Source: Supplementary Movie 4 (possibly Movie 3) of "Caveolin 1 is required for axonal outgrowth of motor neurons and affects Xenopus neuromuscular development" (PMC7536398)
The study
The authors inject Xenopus laevis embryos at the two-cell stage with Morpholinos that block the protein Cav1L, or with a control Morpholino, and later examine swimming, muscle and motor neurons. Injection into one blastomere treats one side of the body; injection into both treats both sides.

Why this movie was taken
It belongs to a set comparing the swimming of control and Cav1L Morpholino tadpoles after a touch stimulus. No label gives the treatment. It is most likely the control Morpholino group of the pair injected in both blastomeres, but this is unsure; a Cav1L Morpholino group cannot be excluded. Six tadpoles lie in a dish in the first frame, in a single panel of ordinary colour light, with no fluorescent marker visible. Exact stage, frame interval and scale are not given.

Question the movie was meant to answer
Do the tadpoles respond to touch, and if they move, how do they move and along what path?

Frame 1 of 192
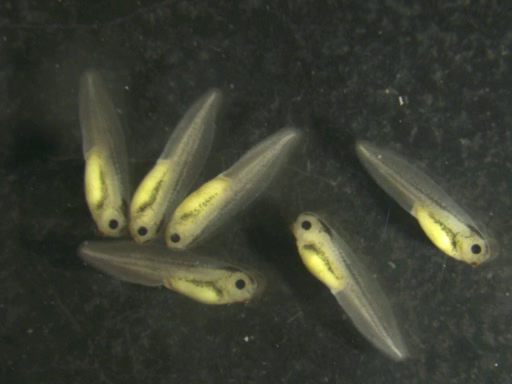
Six hatched Xenopus tadpoles lie at rest on their sides, as is usual for this age when they are not swimming, and their trunks and tails are nearly straight, so neither flank is visibly holding a strong contraction. They still live on maternal yolk, which packs the belly. The fully pigmented eye, the melanophores along flank and head, and the broad finned tail suggest a stage around the late 30s to 40, when the swimming circuit normally works.

In wild-type tadpoles, touch excites Rohon-Beard neurons, whose cell bodies lie in the spinal cord and whose endings spread in the skin. They drive sensory interneurons, which recruit hindbrain and spinal rhythm neurons. Crossed inhibition makes the two sides alternate, and motor neurons release acetylcholine onto the segmented myotomes beside the notochord, sending bends from head to tail.

The touch test probes this whole chain. Losing Cav1L could weaken motor axons, synapses or muscle; a one-sided defect might bias the path, whereas a two-sided one might slow or abolish swimming. The similar, straight body form here shows no gross axial defect, but it cannot reveal the treatment. No probe is visible, and one still frame cannot show whether these animals can respond.

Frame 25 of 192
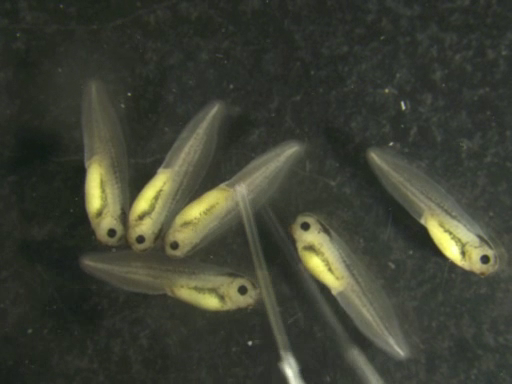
The tadpoles stay at rest while a fine probe approaches, so no swimming circuit has visibly been recruited yet. The tip passes over the lowest animal, then over a neighbour's belly, and settles at the next neighbour's flank just behind the yolk mass, near the start of the tail. Its trunk stays straight, with no coil to either side and no tail beat. The small shifts of all six bodies come without bending, so dish or water movement explains them better than muscle.

In wild-type hatchlings, Rohon-Beard neurons fire within about 5 ms of a brief skin stimulus, yet the first body bend follows only after 63-160 ms, because excitation builds up slowly in hindbrain neurons (PMC6292811). The probe may be hovering above the skin or pressing too gently, or the animal may still be in that delay; a block in sensory, synaptic or muscle function would look the same. Because contact depth is not visible, this stillness is not yet evidence of a Cav1L defect. The untouched neighbours also stay still, so the probe's motion through the water has not been enough to start swimming.

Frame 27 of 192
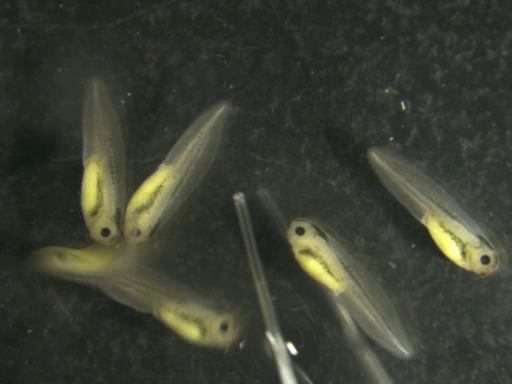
The touched tadpole has now responded: its skin touch pathway, spinal circuit and trunk muscle have together produced an escape. Within one frame its straight trunk folds into a deep bend, with the tail curving the opposite way; by the next it has shot headfirst away from the probe by most of a body length, past its neighbours' heads. The opposed curves suggest a bending wave passing down the myotomes as the two sides alternate, though two frames cannot give the beat rhythm. Because myotomes bend the body sideways, a bend seen from above also suggests it rolled off its flank.

The stillness at frame 25 was therefore probably subthreshold contact or the moment before firing, not a block.

The lowest animal swings round with its trunk almost straight as the swimmer crosses its tail, so it was probably pushed, though its own response may be starting. The others show no swimming bends. One vigorous start shows working neuromuscular transmission in this animal, but does not identify the treatment.

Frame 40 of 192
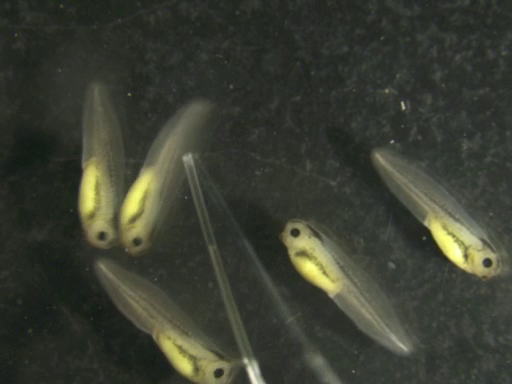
A second tadpole now appears to be starting its own touch response, while the first has already swum out of view within a few frames of its escape, so its later path cannot be followed. The probe reaches the second animal's flank just behind the yolk, and for several frames the trunk and tail stay straight. Then, between frames 39 and 40, its body swings away from the tip and its tail blurs and curves.

In wild-type tadpoles, excitation ramps up slowly and variably in hindbrain neurons after a trunk touch, so the first bend comes about a tenth of a second later, and a weak touch may fail to trigger any (PMC6292811, PMC8699619). The quiet spell could be that ramp, or early contact too light to count. The curving tail suggests myotome contraction. The tip ends slightly on the opposite side from the swinging tail, so a steady push is unlikely, though a quick flick within the frame could have moved it; one frame shows no alternation yet.

The lowest tadpole has settled straight and still, supporting a passive shove by the first swimmer. The other untouched animals show no swimming.

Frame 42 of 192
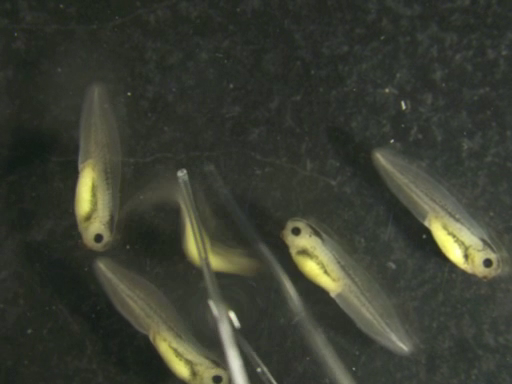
The second tadpole has made a vigorous escape, which settles the doubt at frame 40: its myotomes contracted, since a push could not fold it this way. In one frame the trunk coils into a tight C, with the head wheeling toward the probe. In the next, the head leads off roughly at a right angle to its resting direction, crossing the probe's line, while the tail curves opposite to the trunk. That reversal fits a bend travelling tailward as the other flank takes over, probably through crossed inhibition, but two blurred frames cannot give a beat frequency.

In young Xenopus, the first bend can occur on either side. Because this animal lay on its flank and has probably rolled, its turn toward the probe cannot be read as bias from one-sided muscle weakness.

Its neighbour shifts slightly but stays straight, consistent with a push from displaced water. Two touched animals now respond strongly, arguing against a uniformly severe motor block but not identifying the treatment.

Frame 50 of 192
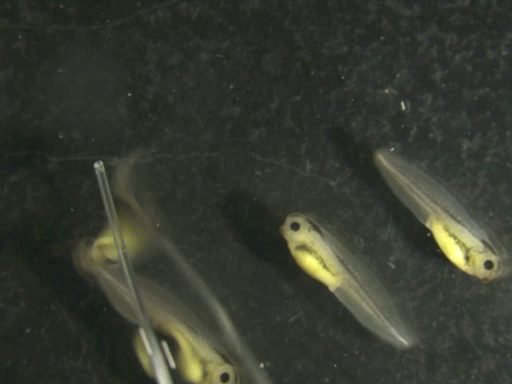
A third tadpole has launched an escape, so its touch pathway also reaches working trunk muscle. The probe rests over its flank, near the junction of trunk and tail, and for several frames the animal shifts slightly without bending. Then within one frame its head turns sharply aside, its trunk swings across the probe, and its tail curves the opposite way. A passive push would not fold the body like this; one side's myotomes are probably shortening while the bend travels tailward. The repeated delay fits light contact followed by a stronger stroke, but also the slow build-up of hindbrain excitation known from wild-type tadpoles.

The second tadpole kept swimming: its heading curved round, and it left past its neighbour's tail with its own tail doubled by blur, suggesting beats within the exposure. That one turning path is not evidence of one-sided weakness.

The lowest animal's apparently bent belly is probably refraction where the probe meets the water surface, since its head and tail stay put. Three of three clearly probed animals have now responded, making a uniform motor block less likely still.

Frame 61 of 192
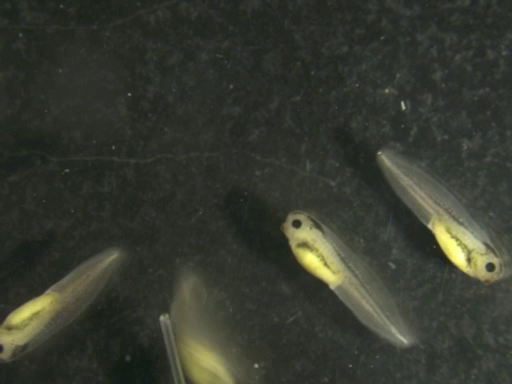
The third tadpole's swimming bout has been short: its motor circuit drove a fast turn and a brief dash past its neighbour's tail, then fell silent. Two frames after the coil it is already heading off with its tail still curved. Soon it lies straight, and it only drifts for the rest of the interval. Its narrow trunk also broadens into a finned side view, so it probably swam upright and rolled back onto its flank once the myotomes stopped beating.

In wild-type Xenopus, bumping the head can stop swimming through trigeminal and GABAergic hindbrain neurons. That could apply here, but its head was out of view; spontaneous termination or weak drive remains possible, so one short bout does not show a Cav1L defect.

The lowest tadpole may now be starting a response. The probe reaches its tail, which blurs, then swings round with the trunk. Contraction is likely, but the probe moves the same way and could be pushing. The two untouched neighbours stay at rest.

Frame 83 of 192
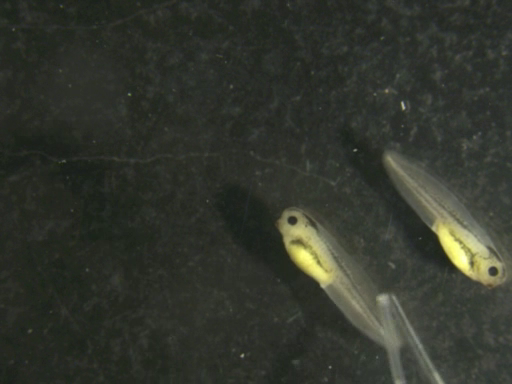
The lowest tadpole has made its own touch-evoked swim: one frame after its tail swung aside at frame 61, only its tail remains at the edge of view, smeared into several outlines, and by frame 63 it is gone while the probe drifted the other way. A push could hardly carry it off tail-last like that, so its myotomes were probably already beating, although the body bend itself was mostly hidden.

The third tadpole, which had stopped after a short dash, is then touched again near the junction of yolk and tail. At frame 69 its tail swings away from the tip while its head barely moves, which a push could do; but it then departs headfirst with a blurred trunk, and is gone by frame 74. Its motor neurons and myotomes could therefore be recruited again soon after the first bout, which argues against lasting synaptic failure or muscle fatigue as the reason it stopped. In other Xenopus work, sodium-pump activity after swimming can shorten the next bout (PMC4635428); here its exit hides the duration.

The probe now overlies the fifth animal's tail, but its trunk stays straight. Contact is uncertain, so this is not yet a failed response. The last neighbour only drifts slightly.

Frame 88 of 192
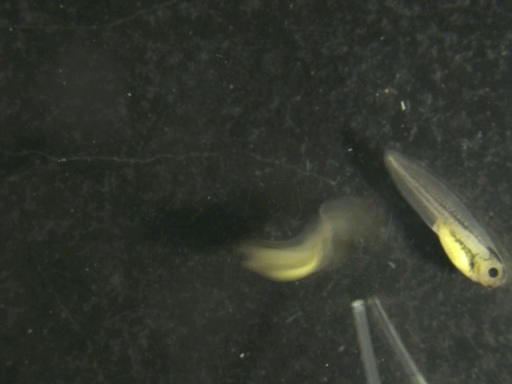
The fifth tadpole has now fired its own escape, so its stillness at frame 83 was not a failed response. The tip swept across its tail without effect, then paused at the fin just behind the yolk. At frame 87 the tail blurs away from the tip while the head stays sharp and barely moves. That first swing may be partly a push, and probably included the stroke that brought Rohon-Beard endings to threshold.

One frame later muscle must be acting: trunk and tail curve in opposite directions, and the whole body has cleared the probe with its head turned aside. A shove would hardly leave this S-shape. It fits one flank's myotomes shortening near the front while the opposite flank contracts farther back, as a wave travels tailward. The blur hides beat rate, and one turn shows no side bias.

All five probed animals have now moved off, four with clear body bends. The sixth, not yet probed, stays straight beside this vigorous start, so displaced water has not triggered it.

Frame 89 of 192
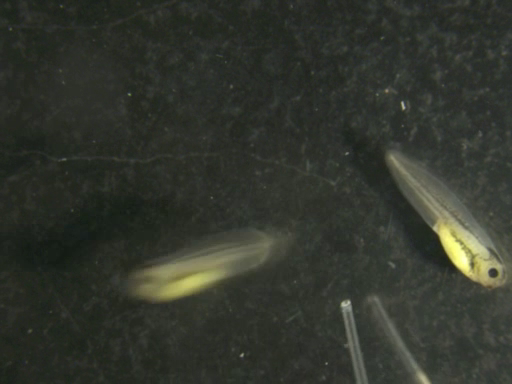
The fifth tadpole has turned its bending start into headfirst travel: within one frame it advances by over half a body length, well clear of the probe, so thrust from its own myotomes, not a push, probably carries it. The S-shape has given way to a nearly straight outline, and the dorsal and ventral fins now show on either side of the muscle, with the yolk along one edge. The animal has therefore probably rolled about its long axis to show a flank.

That roll changes how the straightness should be read. Myotomes bend the body sideways, so bends in this posture would point toward or away from the viewer and be largely hidden. The blurred tail tip is compatible with continued beating, but also with coasting after the first strokes. In other work, a tadpole that starts from its side needs two to four swim cycles before its dense belly brings it upright (PMC8699619), so an unsettled posture this early is not in itself evidence of a Cav1L defect.

The sixth tadpole stays straight and at rest.

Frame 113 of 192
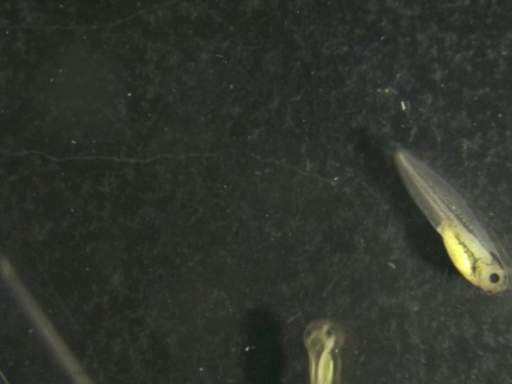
At least one of the escaped tadpoles is swimming again or still swimming, as one now comes back into view head first. Both eyes show on either side of a narrow trunk, so it is seen from its back or belly rather than its flank, and its shadow falls well clear of the body, placing it up in the water above the dish floor. In this posture, side-to-side myotome bends would be visible from above. The faint doubling of its head may be the yaw that goes with tail beats, but the tail is still out of view. Which animal it is cannot be told, nor whether a touch set it going: the probe's tip has been working outside the field since about frame 100.

The fifth tadpole was gone by frame 92, so its escape outlasted the first strokes, though coasting may have helped. One frame later another body skims the edge of view, its curved tail trailing until about frame 97. It appears well behind the point where the fifth left, so it is probably another of the escaped animals, swimming with no probe beside it in view.

The sixth stays straight on its flank, even with the probe passing near its head without clear contact. Its swimming circuit is still untested, so its rest is not a failed response.

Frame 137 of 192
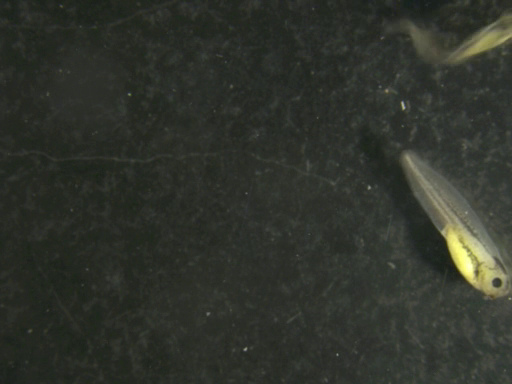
The returning tadpole is truly swimming, not coasting: its motor circuit keeps driving both flanks as it makes a wide U-turn and leaves along the side it entered, by about frame 129. The trunk shows as repeated outlines and the tail tip smears into a fan, as expected if myotomes swing the body to both sides within one exposure, so the head doubling at frame 113 was probably yaw. No probe touches it in view, and the probe is gone by frame 121. In other Xenopus work, hindbrain excitatory interneurons sustain such rhythm after a brief touch.

The curve always bends the same way, but one path, with back or belly up unresolved, cannot show one-sided weakness; steering or the dish wall could also cause it.

At frame 137 a swimmer, perhaps the same one, is leaving past the sixth animal's tail end with its own tail sharply bent, so muscle is still contracting strongly. The sixth only drifts slightly, untested.

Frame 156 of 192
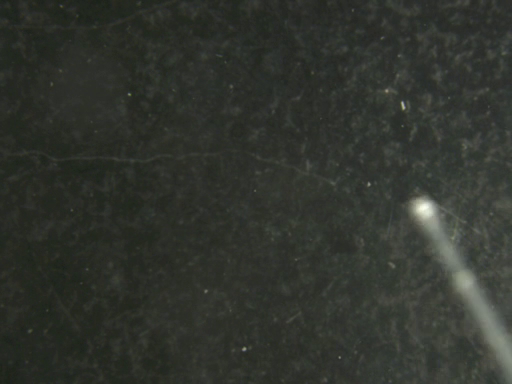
The sixth tadpole, the last untested one, now makes its own touch-evoked escape. It stays straight while the probe passes along its back and then lies across its body with the tip at the ventral fin just behind the yolk, so its circuit does not fire at first contact. At frame 151 the body shifts and its head blurs, which may be partly a push. By the next frame its trunk is folded and its head has swung round to the other side of the probe, with its shadow well away from the body, so it has risen off the floor. The tip has hardly moved, so a shove cannot explain this; one flank's myotomes have probably contracted.

At frame 154 it heads off with trunk still curved, its front end turned by roughly 70 degrees from rest, and at frame 155 it leaves headfirst with its tail trailing. It is gone by frame 156. The bend and exit are captured, but too few frames remain to show alternating beats.

All six probed tadpoles have therefore left rest, most with clear bends. That argues against a complete block of touch-evoked movement, but weaker or shorter swimming remains possible.

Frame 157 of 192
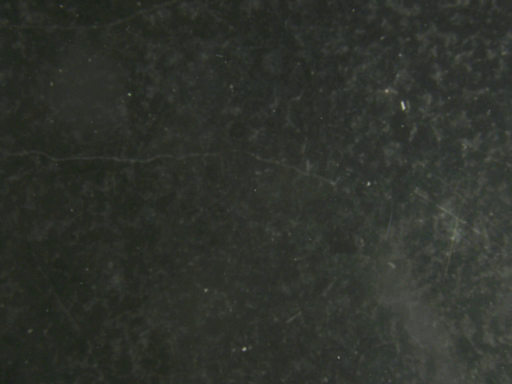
No tadpole is in view, so nothing about muscle or nerve activity can be read in this interval. The broad, faint haze where the probe lay is probably the probe itself, lifted well above the focal plane, which suggests that touching has ended or paused; it is not a returning animal.

The empty floor still carries information. A tadpole with a severe block in touch sensing, spinal drive or neuromuscular transmission would probably have stayed near its resting place, yet none of the six remains, and the third left only after a second touch. Clearing the field does not show normal endurance, because bouts may have ended just outside it. In other Xenopus work, swimming often stops when the head meets a wall or the water surface, but any such stops would be out of view here. Bout length, full path and treatment therefore stay unresolved.

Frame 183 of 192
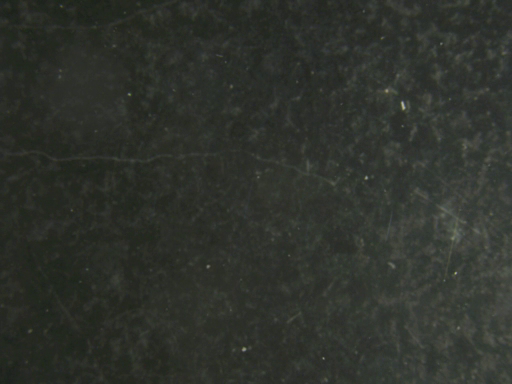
The tadpoles stay out of view throughout this interval, so their nerve and muscle activity cannot be read. The haze at frame 157 is gone by the next frame, which fits a probe being withdrawn, and no new touch is visible.

No animal swims back in any frame, unlike the one that returned around frame 113. Their swimming circuits may have fallen silent after the last bouts, as young Xenopus commonly rest between stimuli, but they could equally be swimming elsewhere in the dish. Fine particles only creep across the floor, so there is no sign of strong stirring by a swimmer close by, though this says little about animals farther away.

The absence therefore adds no evidence for or against a Cav1L defect: the visible escapes still show touch-evoked movement, while endurance remains unknown.

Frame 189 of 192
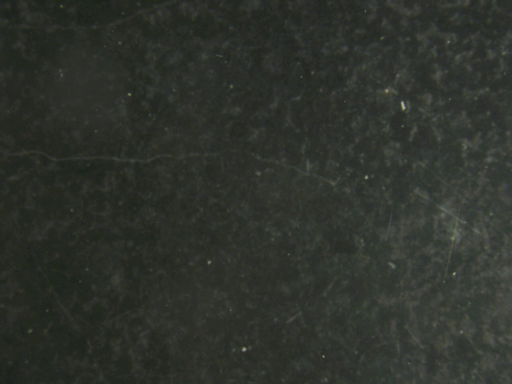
The tadpoles remain out of view from frame 183 to 189, with no returning swimmer and no new probe contact, so this interval shows neither continued swimming nor a return to rest. The suspended particles barely move, which gives no hint of an animal beating its tail close by, but cannot exclude swimming elsewhere in the dish.

The biological reading therefore rests on the earlier responses. Most of these animals bent strongly when touched, and at least one kept swimming along a broad curve, so the path from skin sensory neurons through the spinal circuit to the myotomes was working in them. The third animal's short first bout remains unexplained.

A companion movie of the same study gives a contrast: about twenty tadpoles of similar form are probed repeatedly, yet the group is still lying there at the end, only nudged about. That makes these six more likely the control half of the pair, but neither movie is labelled, and without full paths and bout durations a mild Cav1L defect cannot be excluded.

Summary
These yolk-fed Xenopus tadpoles rest on their sides until touch excites their swimming circuit. In wild-type animals, Rohon-Beard skin neurons drive spinal and hindbrain rhythm neurons; motor neurons then make the myotomes of the two flanks contract alternately, and the bend travels tailward.

All six were still at frame 1. The first bent at frame 26 and shot away at 27, the second coiled at 41 and left by about 46, and the third turned at 50 but stopped after a short dash. The fourth swung aside at 61 and was gone by 63. The third, touched again, was gone by 74. The fifth bent into an S at frame 88 and was gone by 92. An escaped animal skimmed the edge of view at 93-97, one swam a wide U-turn at 111-129, and a swimmer, perhaps the same one, passed at 134-139. The sixth folded at frame 152 and left headfirst at 154-155. The field then stayed empty of tadpoles, so nothing can be read about how or when their swimming ended.

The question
The movie answers the question partly. The tadpoles do respond to touch: all six left rest after probing, with clear body bends in five (frames 26, 41, 50, 88 and 152-154), while the fourth escape is inferred from its smeared tail leaving view. They move by strong sideways bending, with trunk and tail curved in opposite directions in several of them, followed by headfirst travel. The fifth covered about two thirds of a body length in one frame. The U-turn best shows sustained beating and a broad curved path. Most paths leave the field within a few frames, so full route, beat rate and bout length cannot be given, and speed in real time needs the missing frame interval.

Complete loss of movement is excluded. In a companion movie, about twenty tadpoles of similar form stay together under repeated probing, so these six are more likely the control half of that pair; with no labels this remains an inference, and a mild Cav1L defect cannot be ruled out.

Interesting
First, several animals lay still under the probe for some frames, then escaped abruptly. The early contact may have been too light, or the delay may lie in the brain: in hatchlings, excitation builds slowly in hindbrain neurons and the first bend comes 63-160 ms after a brief skin stimulus (PMC6292811). I am moderately unsure, because contact depth and frame interval are unknown. Calibrated strokes with high-speed video and hindbrain recordings would separate the two.

Second, the third tadpole stopped early yet escaped again when retouched. Its first bout may have ended through head contact, weak drive or chance, whereas lasting fatigue is unlikely. The early stop is clear, but its cause is not. Repeated touches in a wide arena, with ventral root recordings and head contact tracked, could separate these.

Third, one swimmer held a curve in one direction throughout its U-turn. Steering, the dish wall or unequal flank drive could explain this, and one path gives low confidence in any bias. Tracking many bouts per animal, with body roll recorded and both flanks' motor output measured, would show whether turning is consistent.

